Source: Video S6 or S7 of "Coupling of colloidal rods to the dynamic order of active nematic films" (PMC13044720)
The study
The authors place micrometre-scale magnetic rods close to active nematic films and follow the rods' motion to study the films' flow, order and forces. The films are cell-free: a dense layer of microtubule bundles at an oil–water interface, driven by kinesin motors and ATP. Rods (10 to 30 µm long, about 0.4 to 0.5 µm wide) lie in the water about 5 µm above the film, parallel to it.

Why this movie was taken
A magnetic field had turned the rod away from the local director (the local direction of microtubule alignment) and was removed before the video starts. One panel, grey scale, probably bright-field, with contrast enhanced to show the film's texture. The dark bar near the centre is the rod; the view may be re-centred on it. Frame rate is 1 fps (S6) or 2 fps (S7); 90 frames. No clock or scale bar.

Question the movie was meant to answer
What does the rod's orientation do relative to the local director once the field is off, and what happens to the film's texture around it?

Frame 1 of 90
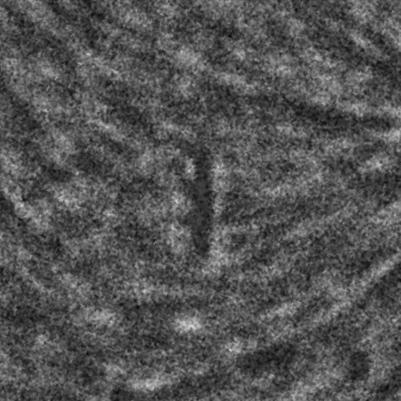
The film is a two-dimensional active nematic built from purified proteins, with no cells. Clusters of kinesin motors burn ATP to walk along neighbouring microtubules, sliding those of opposite polarity apart so that the bundles lengthen. In films of this kind, extension makes aligned bundles unstable to bending, which drives continual flow and creates and destroys orientational defects. The rod takes no part in this chemistry. It sits in the water about 5 µm above the bundles, so it probably feels them mainly through the water they drag, and its own motion can push back on them the same way.

The experiment tests that coupling: with the magnetic torque gone, any systematic turn should come from the film, beyond small thermal jitter.

At the start, the rod is strongly misaligned. Faint striations, which mark the bundles, run nearly perpendicular to it just beyond its lower end and cross its axis at a steep angle on both flanks. The director is not uniform: the bundles descend toward the rod on one side and rise away on the other, forming a broad bend beneath it. Whether the earlier forced rotation made this bend or the film's own activity did cannot be told from one frame. Texture right beside the rod is too faint to give a reliable local director.

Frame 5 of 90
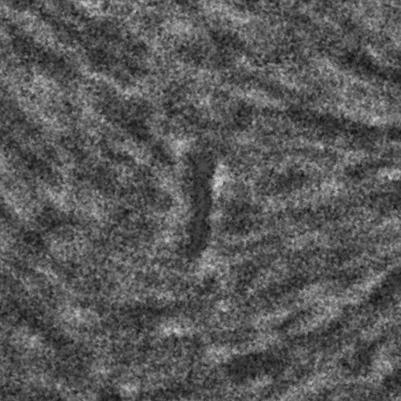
The rod has begun to turn, and the film's own rotation can supply only part of it. Over these four intervals (2 to 4 s) it rotates by 5 to 8°, mostly in the later frames. Its upper end swings toward the flank where the bundles rise away, and its lower end swings the opposite way. This slightly narrows its angle to those bundles, but it still crosses the film steeply.

The surrounding texture turns in the same sense by about 3°: relative to the rod, patches beside its upper end move down and toward the rising flank, while patches below it shift the other way. A drift of the rod or view cannot produce opposite sideways motions, so motor-driven shear is probably dragging the rod through the water. Flow in the fluid weakens away from such a film (PMC10321743), so carriage alone should not turn the rod further than the film beneath. The excess is small enough to be Brownian, so the turn needs to continue before it counts as realignment.

The broad bend persists, with no clear new defect beside the rod.

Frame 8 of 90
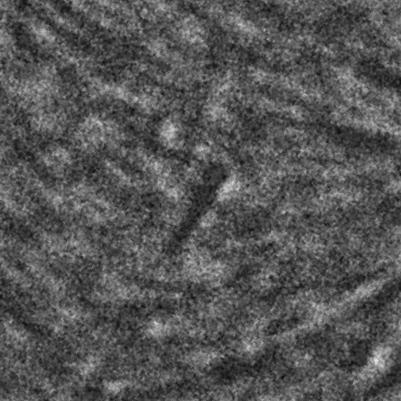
The rod now turns much faster than the film beneath it: about 25° in three intervals (1.5 to 3 s), the largest step first, while the surrounding texture rotates only about 5° in the same sense. Patches below the rod slide away from the rising-bundle flank, and a dark band above on that flank moves toward it and downward, so motor-driven shear does act in the right direction. It is too slow to carry the rod this far, and a persistent turn of this size is unlikely to be Brownian.

A torque that turns the rod toward the bundles is therefore the better reading. It could come from fine-scale flow along the bundles that the texture does not resolve; a leftover magnetic torque cannot be excluded.

The rod's angle to the rising bundles beyond its lower end falls from about 60° to 35°, yet it still crosses the descending bundles beside its upper end almost perpendicularly. Because the director varies over a rod length, this is partial realignment at most. The broad bend persists, with no clear new defect, so any back-reaction on the film is not yet visible.

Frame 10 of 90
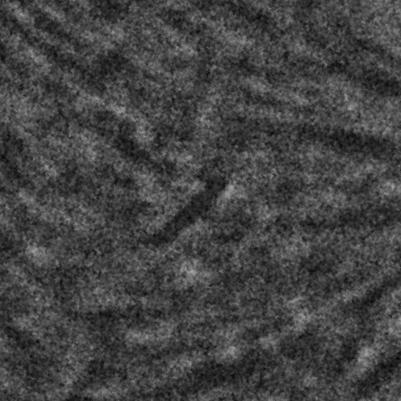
The rod continues to turn in the same sense at an almost unchanged pace, about 8° per interval and 15° in total over 1 to 2 s, although the film around it no longer rotates that way. The texture within about a rod length shows no matching rotation, to within about 2°. Steady carriage by the film's flow therefore cannot explain the turn, and an aligning torque, or a leftover magnetic one, becomes more likely. The rod's lower end sweeps most of the way while its upper end hardly moves, so rotation is combined with drift away from the rising-bundle flank.

The film mostly translates past the rod. Patches below it slide away from the rising flank, and a patch beside the upper end, on the descending flank, now goes the same way; bands farther up on the rising flank move little. Uneven flow close to the rod, below the scale of the texture, remains possible.

It now lies within about 20° of the rising bundles, yet remains roughly 40° from the nearly level ones beneath it and steeply across the descending ones. Alignment with its immediate director is still unproven. The bend persists without a clear defect.

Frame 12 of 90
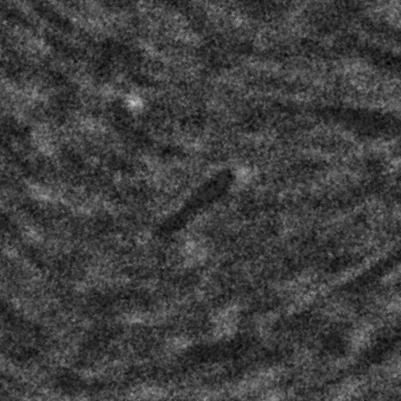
The rod's turn slows sharply. After about 8° per interval, its orientation changes by only about 4° over these two intervals (1 to 2 s), nearly all in the second, which is close to measurement error.

A change in the film's rotation does not explain the slowing. The texture around the rod turns by no more than about 1°, much as it did while the rod was turning fast. Patches below the rod, the band on the rising flank and a bright patch on the descending flank now mostly move the same way, upward. Part of that common motion could be re-centring, but the rod moves upward less than most of them, so the film is also sliding beneath it.

The slowing does not mark full alignment: the rod is 10 to 15° from the rising bundles, but still about 30° from the gently rising ones beneath it and steeply across the descending flank. An aligning torque averaged over such a divided director could weaken here, though a brief thermal swing would look the same. The broad bend persists, with no clear defect.

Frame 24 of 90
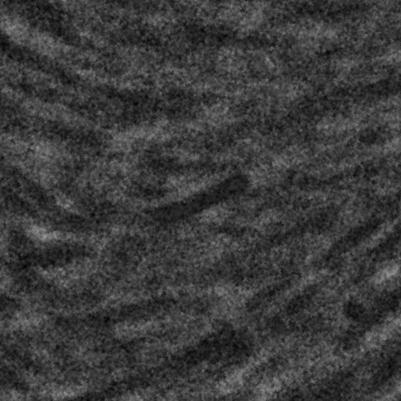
The rod turns again, against the film's slow rotation, then nearly holds: the pause was brief. It rotates about 12° over the first two intervals and 8° more over the next four, settles for about two, then swings back roughly 5°. That reversal is close to measurement error.

During the main turn the surrounding texture rotates about 3 to 6° the opposite way, so the rod is not being carried round with it. The bundles are reorienting as well. On the rising flank above the rod, a band that sloped gently down away from it now rises by 10 to 15°, also opposite to the rod's main turn. Rod and director thus approach each other, and the rod ends within about 10° of the striations just beyond its upper end, though 15 to 20° from the nearly level texture right above it. This is the best evidence so far for a torque toward the local bundles; the small swing back could be the rod following the rotating director.

The descending flank remains steep and the bend looks sharper there, probably reflecting the active bend instability, but no defect is resolved.

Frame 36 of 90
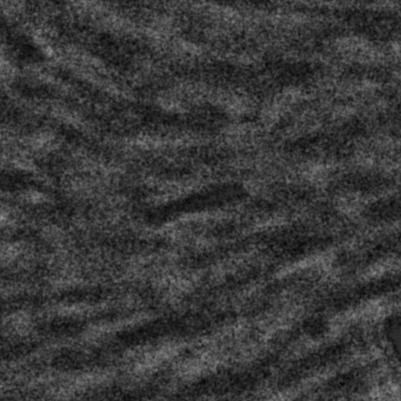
The film now turns slowly and the rod keeps pace: over 6 to 12 s the rod tilts about 8° further toward level, gradually, while the surrounding texture rotates about 10° in the same sense, mostly in the second half. Carriage by the film's flow is enough to explain this turn. The rising bundles beyond the rod flatten from about 35° to 20°. The rod ends within about 5° of them and nearly parallel to the streaks beneath it. This strengthens the case for local alignment, although the director has come partly to the rod.

The flattening reaches a rod length or more away, so motor-driven flow is a likelier cause than the rod's push on the film. Relative to the rod, a dark patch slides about a third of a rod length down the rising flank, roughly along the bundles. Flow along the rod's axis would carry it with little turning, which may explain its steadiness.

The bend sharpening noted earlier did not last beside the rod: the steep descending texture there has faded, persisting mainly farther above. The bend has probably relaxed or moved, and no defect is resolved.

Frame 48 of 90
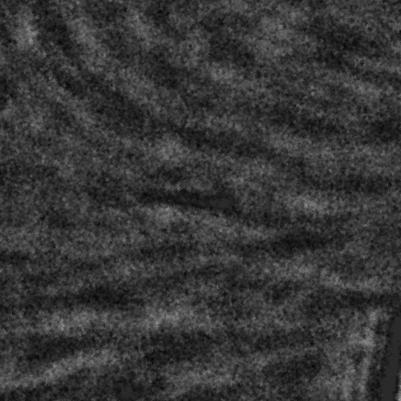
The film turns the rod again as its own director turns the same way. The rod rotates about 20°, to just past level: roughly 10° over the first four intervals, little more than 5° by frame 46, then about 8° more by frame 48. The surrounding texture rotates about 15° over the same time, so carriage by the film nearly accounts for the turn. The rising bundles below flatten from about 20° to nearly level, while those above now descend past it. The rod ends within about 10° of the streaks beside it, so it is tracking a moving director.

Alignment and flow cannot be separated when both turn together. A straight-edged body farther off, perhaps a second rod, turns 20 to 30° in the same sense without lining up with the steeply crossing bundles. It too is probably carried, so rotational flow extends well beyond our rod.

The steep descending bundles spread back toward the rod as a smooth curved band. The bend therefore had not lastingly relaxed, as I suggested; active flow has probably re-formed or returned it. No defect is resolved.

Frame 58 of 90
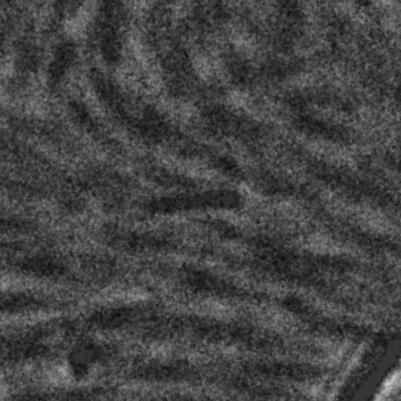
The rod parts from the director on one side. It turns back about 10°, from slightly descending to slightly rising, mostly between frames 53 and 56, while the bundles above it and beyond its right end turn the opposite way and steepen to about 15 to 25°. The angle there widens to 20 to 30°. Only the nearly level streaks on its lower left stay within about 10°, so my reading that the rod was tracking a moving director holds at most for that side.

Film-wide rotation does not explain the reversal: the surrounding texture goes on turning 15 to 20° in the former sense. A patch above the rod slides rightward down the descending bundles, while streaks and a dark particle at lower left slide left, and the straight-edged body turns another 25 to 30° the same way. Local straining flow, drag from the lower-left bundles or Brownian rotation could have turned the rod back.

The bundles above now curve from nearly vertical to shallow, a tighter bend probably driven by extensile activity. No defect is resolved.

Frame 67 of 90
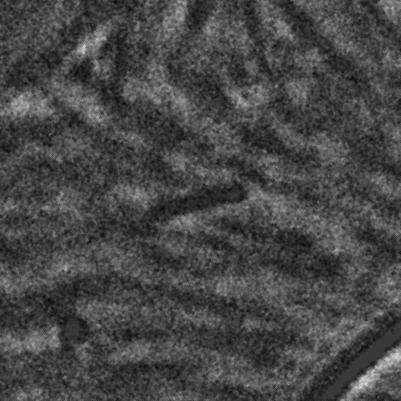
The film forms a −1/2 defect above the rod while the rod and director continue to part. From about frame 62 the tight bend folds into a sharp kink around a dark spot, its upper bundles tipping over, and the director makes a negative half-turn around it through frame 67. Extensile activity probably drives this. In films of this kind such defects arise with +1/2 partners; I can resolve no lasting one here. The spot may be the thinned core or a particle caught in it.

The rod holds near level until about frame 63, then tilts roughly 10° within one or two intervals and stays about 15° above level, while bundles off its right end descend at about 20 to 30°. Their angle widens to roughly 35 to 45°. Only the rising streaks at lower left stay nearly parallel; below the rod they arch over and descend.

The surrounding texture turned the opposite way until frame 63 and hardly turned afterwards, so carriage does not explain the tilt. Finer local flow and Brownian rotation both remain possible. The straight-edged body turns about 10° the opposite way. The lower-left particle's leftward slide stops by about frame 61, then partly reverses, so the shear noted earlier has weakened there.

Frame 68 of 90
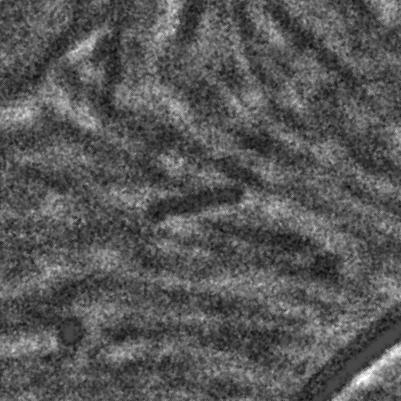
The film keeps its −1/2 defect, now sharply outlined, while the rod holds its orientation. In this one interval (0.5 to 1 s) the dark spot in the fold fades and clear bundle edges replace it. From the fold's apex, one arm rises to the right, one descends to the right and one runs left, with bundles curving past on all three sides. The director still makes a negative half-turn around this junction, which extensile sliding probably produced by buckling the bend. Defects of this kind arise with +1/2 partners in such films; I can resolve none here.

The rod stays 13 to 15° above level, still well across the descending bundles off its right end. Texture above it shifts slightly left and down relative to it, more than the particle below does, yet this weak shear produces no measurable turn.

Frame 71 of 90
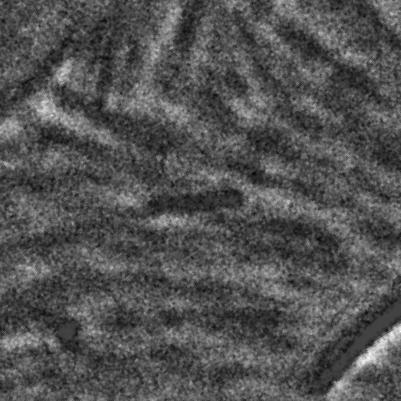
The rod swings partway back toward the director on its right while the film holds its −1/2 defect. The rod tilts from 13 to 15° above level to about 5°, with the largest step in the last interval. It lies nearly parallel to the streaks arching beneath it. Its angle to the nearest bundles off its right end narrows to about 20°, though they steepen farther out. A turn this small and sudden could be local flow, alignment or Brownian rotation; film-wide rotation is unlikely, since the surrounding texture hardly turns and the straight-edged body turns about 4° the other way.

The negative half-turn around the three-armed junction survives all three intervals. The junction shifts left and down relative to the rod while its lower-right arm lengthens, as motor-driven flow carrying it and stretching bundles might do. No +1/2 partner is resolved.

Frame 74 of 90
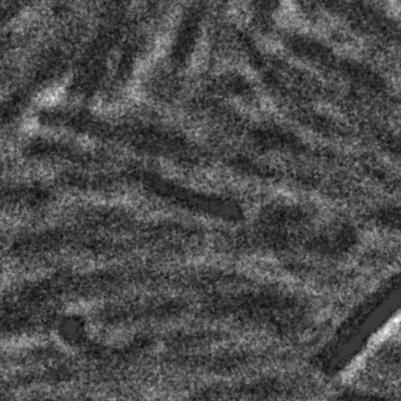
The rod swings back toward the director on its right, and alignment by the film now looks likelier than carriage by rotating flow. From about 5° above level it turns past level to about 20° below: roughly 15° in the first interval, then about 8° and a few degrees. It ends within about 10° of the bundles descending just above it, but crosses the nearly level streaks at lower left at 20 to 30°. A turn that slows as the angle closes is what an aligning torque would give, and its persistence weakens the Brownian reading.

Film-wide rotation does not explain it. The surrounding texture turns by no more than about 2°, and the opposite way: texture at upper left moves left and down relative to the rod while the straight-edged body rises and hardly turns. Local straining flow could still contribute.

The defect moves along the kink. By frame 73 the negative half-turn is no longer at the bright upper-left junction, whose lower-right arm fades and flattens; it lies about a rod length or more to the right, where the steep bundles meet the descending ones. Bundles have probably merged across the old junction as the fan beside it opened. No lasting +1/2 partner is resolved.

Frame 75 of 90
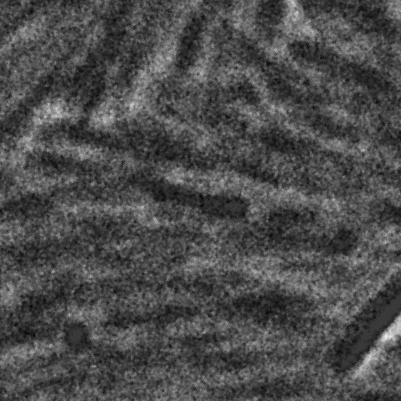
The film probably carries the rod a little way back, so the turn of the last interval did not simply settle onto a fixed angle. In 0.5 to 1 s the rod swings from about 20° below level to about 14°, reversing its previous turn. It remains within about 5° of the bundles descending just above it, so local alignment holds, and the swing may correct a slight overshoot.

The surrounding flow offers a partial explanation. Relative to the rod, patches at upper left move down, the lower-left particle and the straight-edged body move right, and texture off the right end hardly moves. That circulation has the sense of this turn, but it would supply only 2 to 3° of it. The body's own rotation is within error, and a single step this small could be Brownian. Neither alignment nor carriage is established by it.

The −1/2 defect now sits above and slightly to the right of the rod, where steep bundles fan into descending ones. The old bright junction at upper left carries no half-turn any more, and its left arm breaks into patches around a dark wedge. No +1/2 partner is resolved.

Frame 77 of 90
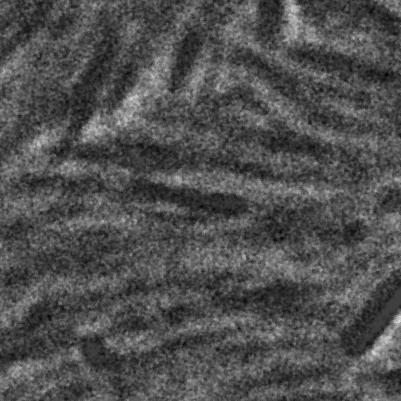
The film now turns its bundles and the rod together, so rotating flow is probably carrying both. The rod changes within error in the first interval, then tilts about 5° toward level, ending 10 to 12° below it. The bundles just above it flatten by a similar amount, so they stay within 5 to 7° of the rod. Alignment therefore persists, but shared rotation would preserve it without any aligning torque.

The circulation suspected in the last note continues, at 2 to 3° per interval: relative to the rod, texture at upper left moves left and down, the lower-left particle moves right and down, and a dark spot off the right end and the straight-edged body move right and up. That body hardly rotates, so the flow is not a uniform rotation.

The −1/2 defect stays above and slightly to the right of the rod, with almost no drift: bundles stand steep over it, descend to its right and run level beneath. To its left, rising bundles gather into a sharper bright band, probably through motor-driven straining, as the remains of the old junction slide about a quarter of a rod length left and down. No +1/2 partner is resolved.

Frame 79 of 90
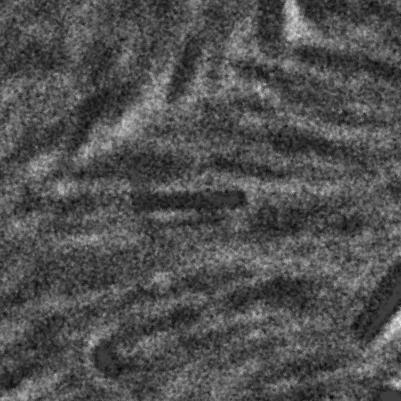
The film's rotating flow carries the rod partway, and the rod turns faster than it: 8 to 9° in the first interval and about 5° in the second, from 10 to 12° below level to 1 to 3° above. The surrounding texture turns about 6° in all, roughly half the rod's turn. The nearest bundles above also flatten by about 6° and end almost level, so the rod reaches them to within about 5°. Carriage plus a torque toward the bundles would give this, though a thermal step could supply the difference.

The circulation fits the sense of the turn. Relative to the rod, texture at upper left moves down, the lower-left particle right and the straight-edged body up; that body is leaving view, so its own rotation cannot be judged. Rotation is not uniform, though: a dark rising band at upper left flattens by roughly 20° the opposite way, so motor-driven flow is probably straining the film as well.

Around the −1/2 core, bundles rise on its left, run level beneath, descend right and stand steep above. Texture curls around the lower-left particle, but halo or a bend could explain that; no +1/2 partner is established.

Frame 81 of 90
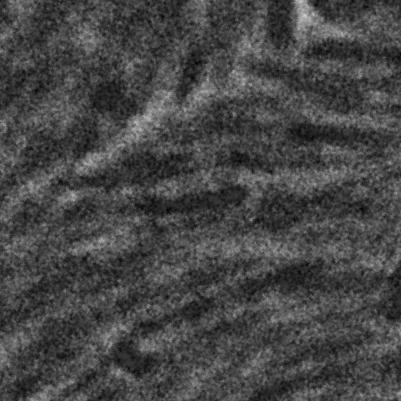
The film's rotating flow goes on carrying the rod and now visibly turns the bundles around it too. The rod tilts from 1 to 3° above level to about 8°, mostly in the second interval; the surrounding texture turns about 5°, so carriage accounts for most of it. The bright band just above it goes from nearly level to rising by 8 to 10°, the bundles descending farther right flatten by 5 to 8°, and the streaks below steepen by 5 to 10°. The rod therefore stays nearly parallel to its immediate director, but shared rotation explains this without a separate aligning torque.

Relative to the rod, texture off its right end moves up and texture at its upper left moves down, fitting that turn. Most features also shift right, so the film is probably sliding past the rod as well, and the straight-edged body passes almost out of view.

The −1/2 core above the rod shifts right and up, about a third to half of a rod length. Rising streaks now pass the lower-left particle with less curl, weakening any suggestion of a +1/2 defect there.

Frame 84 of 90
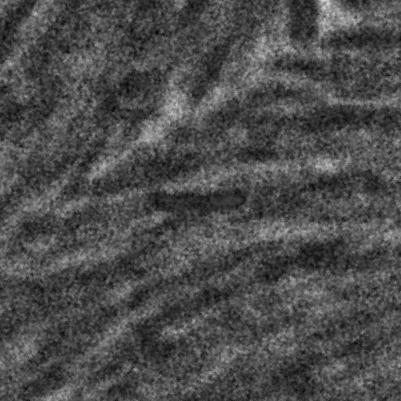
The rod turns back while the film's bundles go on turning the other way, so carriage by the surrounding rotating flow no longer explains its motion. The rod tilts from about 8° above level to nearly level by the last interval (1.5 to 3 s in all), while the texture around it turns about 5° in the opposite sense. The bright bundles just above it steepen to about 15°, so their angle to the rod opens to about 15°, and those just below rise as steeply or more. Neither an aligning torque toward those bundles nor shared rotation would do this. The director is shallower off the rod's right end, so uneven drag along its length could contribute; a turn this small may also be Brownian.

Relative to the rod, texture off its right end moves right and up while streaks at lower left slip slightly down, keeping the earlier circulation. The lower-left particle and the −1/2 core both shift right, so the film is probably still sliding past the rod. The straight-edged body at lower right has left view. The core now lies close to a different feature, a dark upright strip at the upper edge; it could be a second body or a gap in the film.

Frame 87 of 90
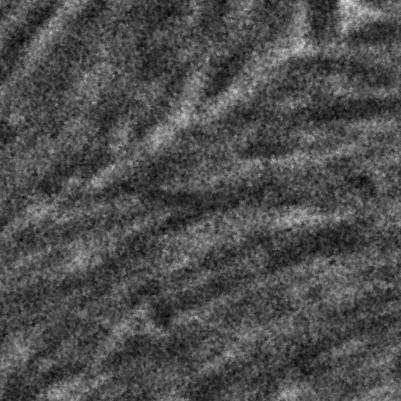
The film keeps turning its bundles while the rod holds near level, so the mismatch does not close while the rod can still be measured. Through frame 86 the rod stays within about 5° of level, and the bundles just above it rise at about 15°. By frame 87 the rod's edges have almost merged with the film's texture. The bundles stay clear, so the rod has probably left focus by changing height or tilt; its final angle is unreliable.

Bundles below the rod already rise at 20 to 25° and barely change, while those farther up on the right turn past level and begin to rise. Relative to the rod, the lower-left particle and nearby patches move up while bright bundles at upper left slip slightly down, so motor-driven flow probably squeezes the film toward the rod as well as rotating it. The −1/2 core moves right and up to the edge of view beside the dark upright strip, where its half-turn can no longer be checked.

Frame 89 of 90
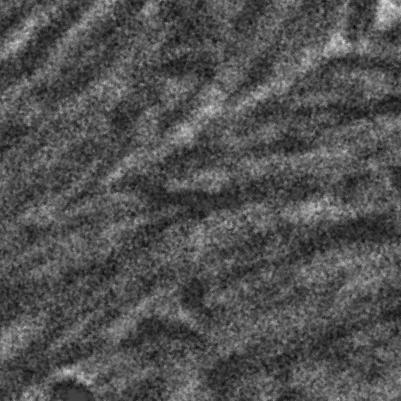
The film is sliding past the rod while the rod holds its orientation, so the mismatch persists. Over 1 to 2 s the bright junction beside the upright strip, the rising bundles leading to it and the dark spots on either side of the rod all move right relative to it, by about a quarter of a rod length, mostly in the second interval. A dark bar stays near level through this shift. It is therefore probably the rod, still visible though faint, and not film texture as its blurring suggested. The bundles just above it rise at about 15°, leaving a 15 to 20° angle.

Flow along the rod's axis exerts little torque, which may explain the steadiness. The particle below also moves up, whereas texture above does not descend by as much, so the suspected squeezing continues mainly from below. The rising bundles at upper left flatten by several degrees, probably strained by the same motor-driven flow. A small arch of texture persists below the particle, but its halo could contribute and no half-turn is found there, so no +1/2 partner is established.

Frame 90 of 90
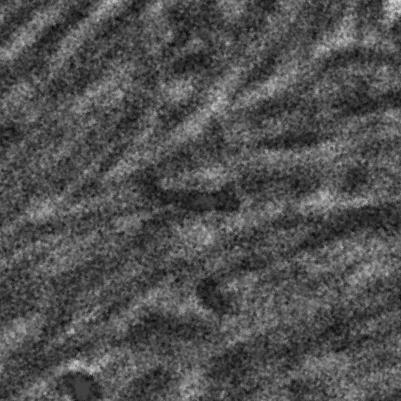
The film keeps sliding past the rod without bringing it into line with the bundles above. The bar regains dark edges and two distinct ends, confirming that it is the rod and that its fading at frame 87 was temporary, probably a change of height or tilt. It lies about 5° below level while those bundles rise at about 15°, leaving a mismatch near 20°.

Texture below the rod moves right faster than texture above. That shear should turn the rod toward the bundles, yet it does not in this single interval (0.5 to 1 s). The particle below looks elongated beside its small arch, but still does not establish a +1/2 defect.

Over the whole movie, the rod left its steep starting angle and came near the local director repeatedly, but did not stay there. Its early turn outran the film's rotation, so the film's flow alone did not drive it; later turns partly followed that flow. An aligning torque and carriage by the flow probably act together on a director that itself keeps turning. The large texture changes are probably the film's own activity; no lasting disturbance can be assigned to the rod.

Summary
Kinesin clusters burn ATP to slide microtubules of opposite polarity, and the extending film bends and flows. The film acts on the rod through the water, but its visible rotation explains only some of the rod's turns. Times are given as 2 fps to 1 fps.

The rod starts almost perpendicular to the nearby bundles. It turns about 45° by frame 10 (4.5–9 s), far more than the film around it, slows, and nears the local director by frames 24–36 (11.5–35 s). The film and its director then turn as well: at frame 48 (23.5–47 s) the rod lies just past level, within about 10° of the neighbouring streaks.

Rod and right-hand bundles then part, to 35–45° at frame 67 (33–66 s). Above them, a bend folds into a −1/2 defect from about frame 62 (30.5–61 s). The rod swings back within about 10° at frame 74 (36.5–73 s), and rod and bundles turn together through frame 81 (40–80 s). A 15–20° mismatch reopens and remains at frame 90 (44.5–89 s).

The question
The movie answers partly. With the field off, the rod leaves its steep angle and approaches the local director (frames 1, 24 and 36). It does not lock there: frames 58–68 show a wide mismatch on the right, frames 74–81 renewed near-alignment, and frames 84–90 a smaller mismatch. The early turn is too large and persistent for Brownian rotation alone. It is also too fast for carriage: between frames 5 and 10 the rod turns about 40° while the surrounding texture turns about 5°, and during frames 12–18 the texture turns slightly the other way. A sister movie of the same experiment likewise shows a fast first turn over a nearly still film. This favours a torque toward the bundles, although a leftover magnetic torque is not excluded. In frames 24–48 and 75–81 the film turns with the rod, and there alignment and carriage cannot be separated.

The texture around the rod bends, shears and folds, yet the largest changes extend well beyond it. They are probably the film's own activity. Without a view before the rotation or a rod-free control, a weak or early disturbance by the rod cannot be excluded.

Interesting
1. The bend folds into a −1/2 defect without a lasting +1/2 partner in view (frames 62–86). Between frames 71 and 75 its half-turn leaves the bright upper-left junction and reappears about one and a half rod lengths to the right along the same kink. The core may have slid along the kink, or bundles may have merged across the old junction. Confidence is high for the half-turn, moderate for one continuous defect. Fluorescent microtubules in a wider field would follow the core and find any partner.

2. The rod turns in bursts, faster than the film (frames 5–10, 71–74) or against it (frames 12–18, 53–56, 81–84). Fine-scale flow along the bundles may exert an aligning torque, or a magnetic torque may remain, from the rod's own remanence in a weak ambient field or from the straight-edged body if that is magnetic. Confidence is high for the early mismatch with the film, moderate for the later bursts and low for any cause. Flow mapping with tracer beads at rod height, non-magnetic rods and ATP-depleted films would separate these.

3. The rod fades at frame 87 and is distinct again by frame 90. Converging flow might lift or tilt it, changing its coupling to the film, but a focus shift is possible. Confidence is low. Holographic or multi-plane tracking would measure height and tilt.

